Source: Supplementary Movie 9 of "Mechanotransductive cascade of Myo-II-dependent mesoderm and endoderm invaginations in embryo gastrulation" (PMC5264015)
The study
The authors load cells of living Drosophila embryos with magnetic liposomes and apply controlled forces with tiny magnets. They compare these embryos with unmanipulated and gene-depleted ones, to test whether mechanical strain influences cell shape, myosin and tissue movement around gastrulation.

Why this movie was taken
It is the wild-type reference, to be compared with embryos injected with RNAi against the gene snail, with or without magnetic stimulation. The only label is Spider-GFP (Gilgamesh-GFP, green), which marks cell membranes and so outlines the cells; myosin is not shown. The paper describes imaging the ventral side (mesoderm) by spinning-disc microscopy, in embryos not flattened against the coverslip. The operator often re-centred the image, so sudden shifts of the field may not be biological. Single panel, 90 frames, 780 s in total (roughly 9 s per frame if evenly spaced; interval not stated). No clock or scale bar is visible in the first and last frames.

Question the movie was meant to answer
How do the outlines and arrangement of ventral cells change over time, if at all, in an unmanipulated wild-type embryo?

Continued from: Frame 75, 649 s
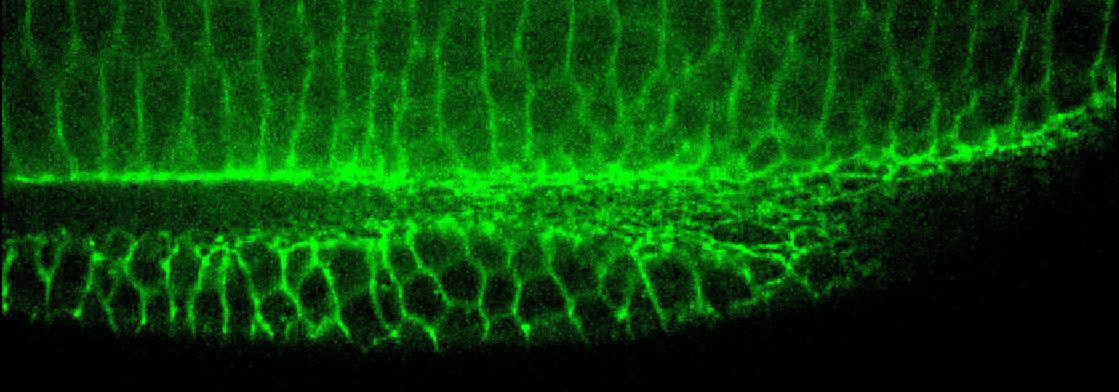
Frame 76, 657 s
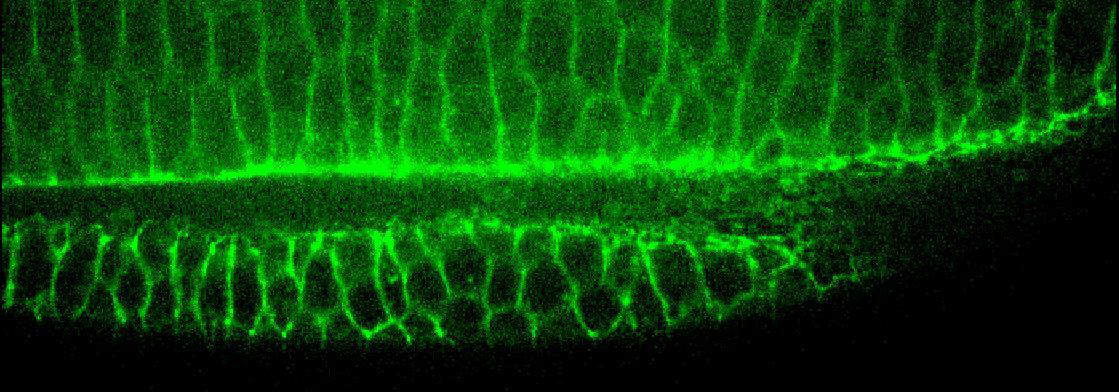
The mesoderm has dropped below the imaged level along most of the visible band, making the furrow almost continuous in about 9 s. The puncta and haze left by the constricted apices at 649 s clear together, so the trough advances at least six cell widths, its fastest step yet. Only a patch of faint streaks remains at its right end, where the former knot has lost nearly all its outlines. Such near-simultaneous loss fits the rapid infolding phase, when the bent sheet sinks as a unit, although the section cannot show how deep it goes.

Both flanks sharpen into shoulders. The inner lip is one Spider-GFP-rich line, but it does not move as one: in the middle and right it steps inward by about a quarter of a cell as the apices beside it disappear, while on the far left it edges toward the outer flank. The freshly infolding part of the lip is therefore still curving below the section, ahead of any closing movement. The outer flank's cells gain closed, bright borders facing the trough while staying broad and, as far as can be followed, in order; they are probably drawn in without constricting. The flanks have not met. Farther right, marginal membrane thins toward the lip without a second flank, so folding there remains unproven.

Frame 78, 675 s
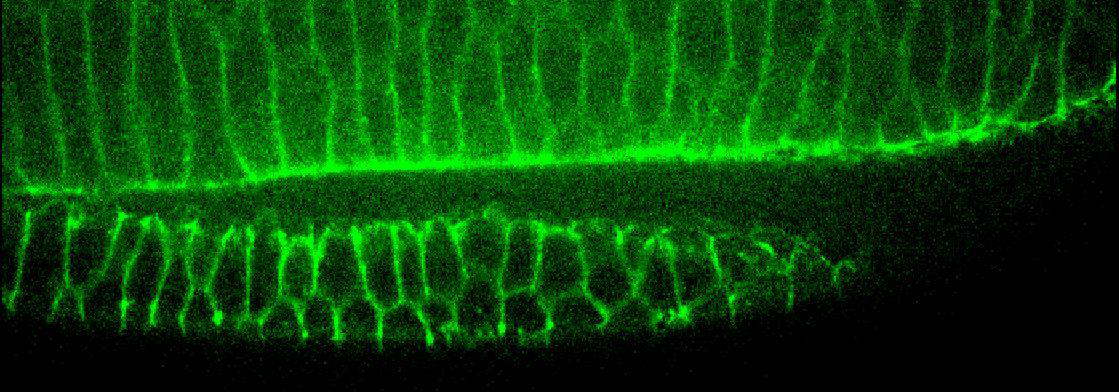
The furrow is starting to close on the far left, where it first opened, while its other end is still clearing. On the left the flanks converge steadily: the gap falls to less than half its width by 675 s as the inner lip and outer cells approach each other, with rounded outer tips almost touching the lip. Toward the middle the trough stays wide, and toward the right the lip still retreats inward as the surface beside it sinks. Closure therefore seems to follow the same left-to-right order as folding, as expected if the sinking mesoderm draws both shoulders over it.

More small profiles appear along the embryo's edge behind the outer shoulder. More lateral cells are probably coming into view as the flank is pulled in, and the long side walls inside the lip fit a similarly bending sheet. Both flanks also slide rightward by about a third of a cell in these 18 s, faster than before, while the embryo's sloping edge stays in place.

At the right end, the last streaks clear, but the nearest outer cells lose their trough-facing borders and break into fragments. They may be curving below the section or being grazed obliquely; they do not clearly show constriction. The internalized mesoderm remains unseen.

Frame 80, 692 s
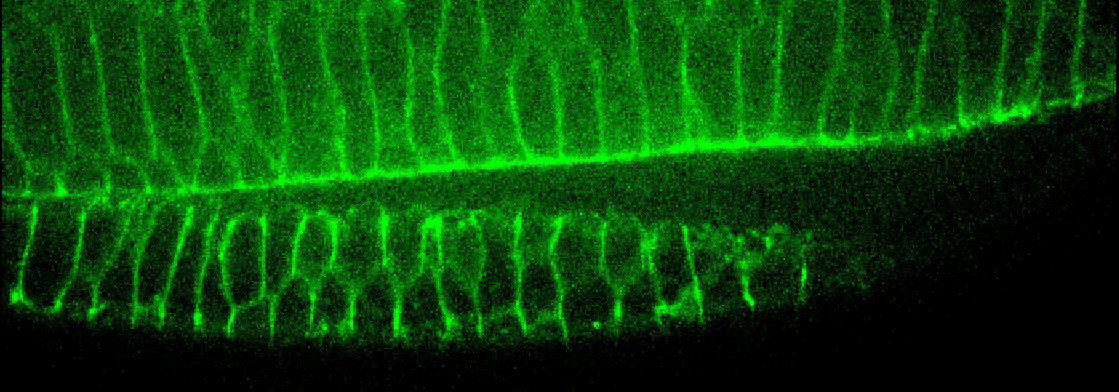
The furrow is closing like a zip along the axis: the flanks come together on the far left, and the near-contact extends several cell widths toward the middle. There, the tips of the outer cells' side walls reach the inner lip by 692 s. In the middle the gap narrows more modestly, mostly because the outer shoulder advances, and at the right it stays wide. This gradient supports closure following the order of folding, with the internalizing mesoderm probably still drawing lateral cells over itself.

The outer cells mostly keep their order as they move. Several lose the Spider-GFP-rich borders facing the trough, leaving rounded or open ends, so their apices are probably curving below the section. One narrows to a bright tip, but a single cell is not evidence that the flank constricts.

Both flanks slide rightward together by another third of a cell. The movement adds to earlier shifts in the same direction while the embryo's sloping edge has stayed in place, so it is tissue flow along the axis rather than re-centring. At the far right, the last outer-cell fragments fade, so folding there remains unresolved, as does whether the left flanks have sealed below this plane.

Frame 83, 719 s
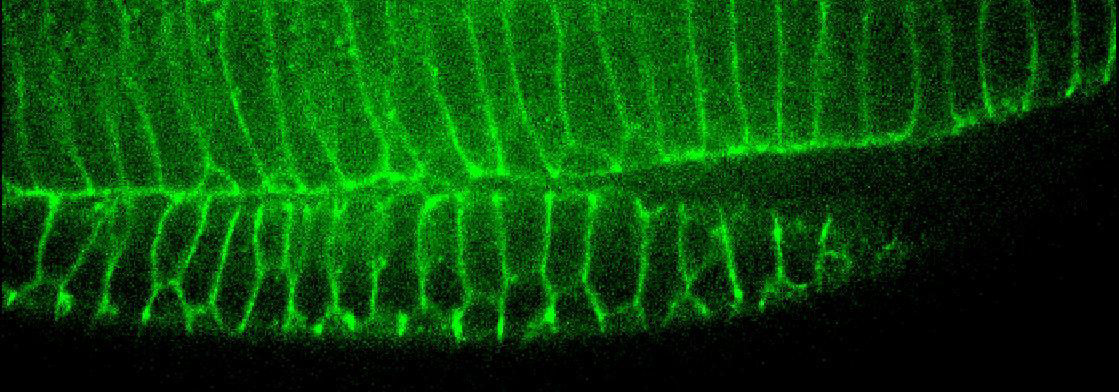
The flanks are closing over the internalizing mesoderm, and near-contact spreads quickly along the axis, from the left to just past the middle in 27 s. The middle gap falls to under half its width as the outer shoulder advances and the inner lip moves slightly outward, while the right end narrows but stays open. This supports zip-like closure in the order of folding.

Where the flanks meet, the inner lip changes from one taut Spider-GFP-rich line into short segments with small rounded or triangular profiles behind it. These are probably cells curving over the shoulder; in other work, mesectoderm cells meet at the midline, but outlines cannot identify them.

Both flanks flow rightward by about half a cell, and more inner side walls slant with their furrow ends leading. The surface layer beside the furrow may be moving ahead of the deeper parts of the cells, as in shear, though oblique sectioning could contribute to the tilt.

At the far right, outer-cell outlines reappear, so their earlier fading was not lasting loss. Whether the seam has sealed below remains unseen.

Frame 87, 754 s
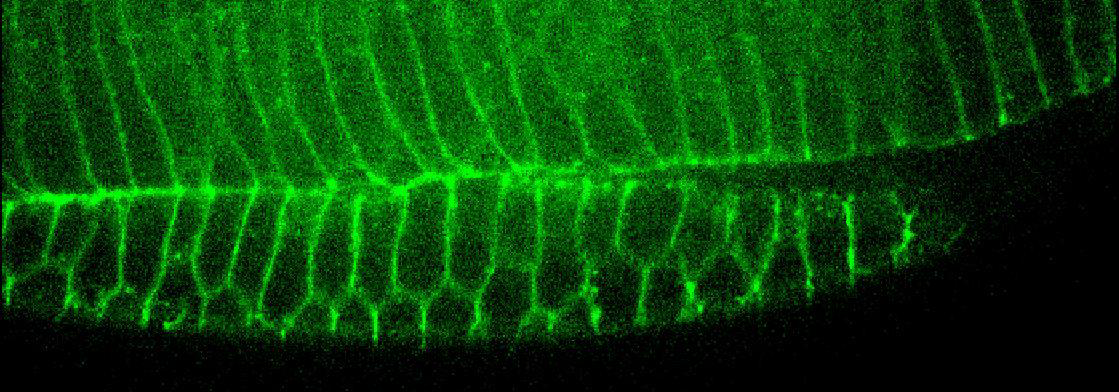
The flanks have nearly finished closing over the internalizing mesoderm, with only the right end of the furrow still clearly open. Right of the middle, the gap falls to about half its width as the inner lip and outer cell tips converge, continuing the zip-like closure. Along the left, both flanks now share one bright seam, where their Spider-GFP-marked membranes are probably pressed together. The small profiles I saw behind the lip at 719 s have mostly gone, so they were transient.

Behind the outer shoulder, small polygons become a more continuous second row, as expected if lateral cells are being drawn into view.

Both flanks keep sliding rightward while the embryo's curved edge barely moves, but no longer evenly: cells move about a quarter of a cell at the closed left end and most of a cell near the open right end. The tissue is therefore lengthening along the axis as well as flowing, perhaps as early germband extension, which in other work overlaps with mesoderm invagination (PMC11081494). Inner side walls farther right now slant too. No neighbour exchange is resolved, and the sealed depth and internal mesoderm remain unseen.

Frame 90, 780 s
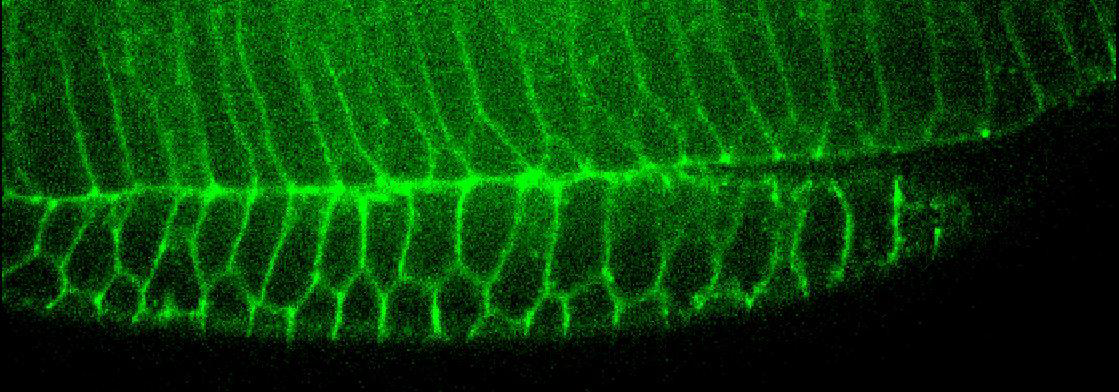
The ventral furrow is nearly shut: the flanks have closed over most of the internalizing mesoderm, leaving a narrow slit toward the right end. Over these 26 s the Spider-GFP-rich seam extends by several cell widths, and the gap ahead of it falls to roughly half its width, so closure keeps following the order of folding.

The outer flank also stretches along the axis. Its left and middle side walls move right only slightly, while those near the open end travel most of a cell width, alongside inner cells there. This gradient, with the embryo's edge nearly fixed, rules out re-centring alone and fits axial tissue flow, perhaps early germband extension, though no neighbour exchange is resolved.

Polygons behind the outer shoulder now form a clearer row, probably lateral cells drawn ventrally. The last outer cell at the right end breaks into puncta, likely through a section change.

Overall, this wild-type sheet passes from quiet packing through marginal constriction to rapid infolding and closure. Myosin, furrow depth and the internal mesoderm remain unseen.

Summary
The blastoderm is a single epithelial sheet that turns a shape change at one cell surface into a fold. In other work, Twist and Snail specify the ventral mesoderm, whose medio-apical myosin pulls on adherens junctions until apices shrink and the sheet bends inward. Here Spider-GFP shows only the resulting membrane changes. Until about 210 s, cells keep their neighbours and areas while the sheet drifts slightly. From 210 to 316 s the marginal rows begin to shorten and move inward. From 316 to 508 s several rows lose about 40 to 60% of their area, mainly by shortening across the future furrow, while deeper cells move toward them and outer rows move in from the margin. This convergence from two sides indicates constriction rather than a roll. A trough between two flanks appears around 587 s and lengthens by 631 s. The constricted apices then leave the imaged level along most of the band between 640 and 657 s. From 675 to 780 s, the flanks close over the probably internalizing mesoderm, leaving a narrow slit at one end. The tissue also shortens along the axis until after 561 s, then flows the opposite way.

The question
Ventral outlines change strongly and in sequence: near-isotropic polygons (0 to 210 s), first shortening at the margin (210 to 316 s), cells elongated along the future furrow and losing area (386 to 456 s), a crowded band of slit-like apices (482 to 561 s), a trough (587 to 657 s) and a nearly closed seam (754 to 780 s). Flanking cells show longer profiles toward the furrow, and no neighbour exchange is resolved. The movie answers clearly that the wild-type sheet constricts, folds and closes. In the study's snail RNAi movie of similar length, followed cells keep their median area within about 6% and no furrow forms, so the difference is large, though the field there is different. How individual cells change is answered only partly, because one plane cuts a curving surface and side walls replace apical outlines. Early pulses, myosin, furrow depth and any role of strain cannot be judged from this movie.

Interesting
First, folding and closure both start at one end of the field and spread toward the embryo's curved end, but the final drop is almost simultaneous. In other work, the furrow deepens first in the mid-embryo and propagates toward the poles although constriction is uniform along the axis (PMC9187723), and a slow priming phase precedes rapid infolding (PMC8896829). This movie fits both, but the order could depend on where the flat section meets the surface: in another wild-type movie of the study, dark gaps open at both ends of the field while the middle still holds constricted apices. Light-sheet imaging with a myosin reporter, repeated across embryos, would test this.

Second, the ragged apical membrane at 0 s is largely gone by 421 s, before the strongest constriction. In other work, villous apical membrane is removed by endocytosis as cellularization ends, and this endocytosis is prominent in ventral cells before their apices shrink (PMC3753550). I am unsure that the same is seen here, because early clearing partly reversed and the sheet was also sliding inward from the margin. Apical z-stacks or electron microscopy of timed embryos would test it.

Third, the axial movement reverses. From 316 to 561 s the sheet slides leftward, faster on the right, and shortens by about a tenth along the axis. From about 570 s it flows rightward, by some 2.5 cell widths in total, and after 719 s it lengthens, while the embryo's edge stays nearly fixed. Constriction probably pulls along the axis first, and early germband extension may then take over. Tissue flow is clear, its cause is not; whole-embryo tracking, including in embryos defective for extension, would test it.

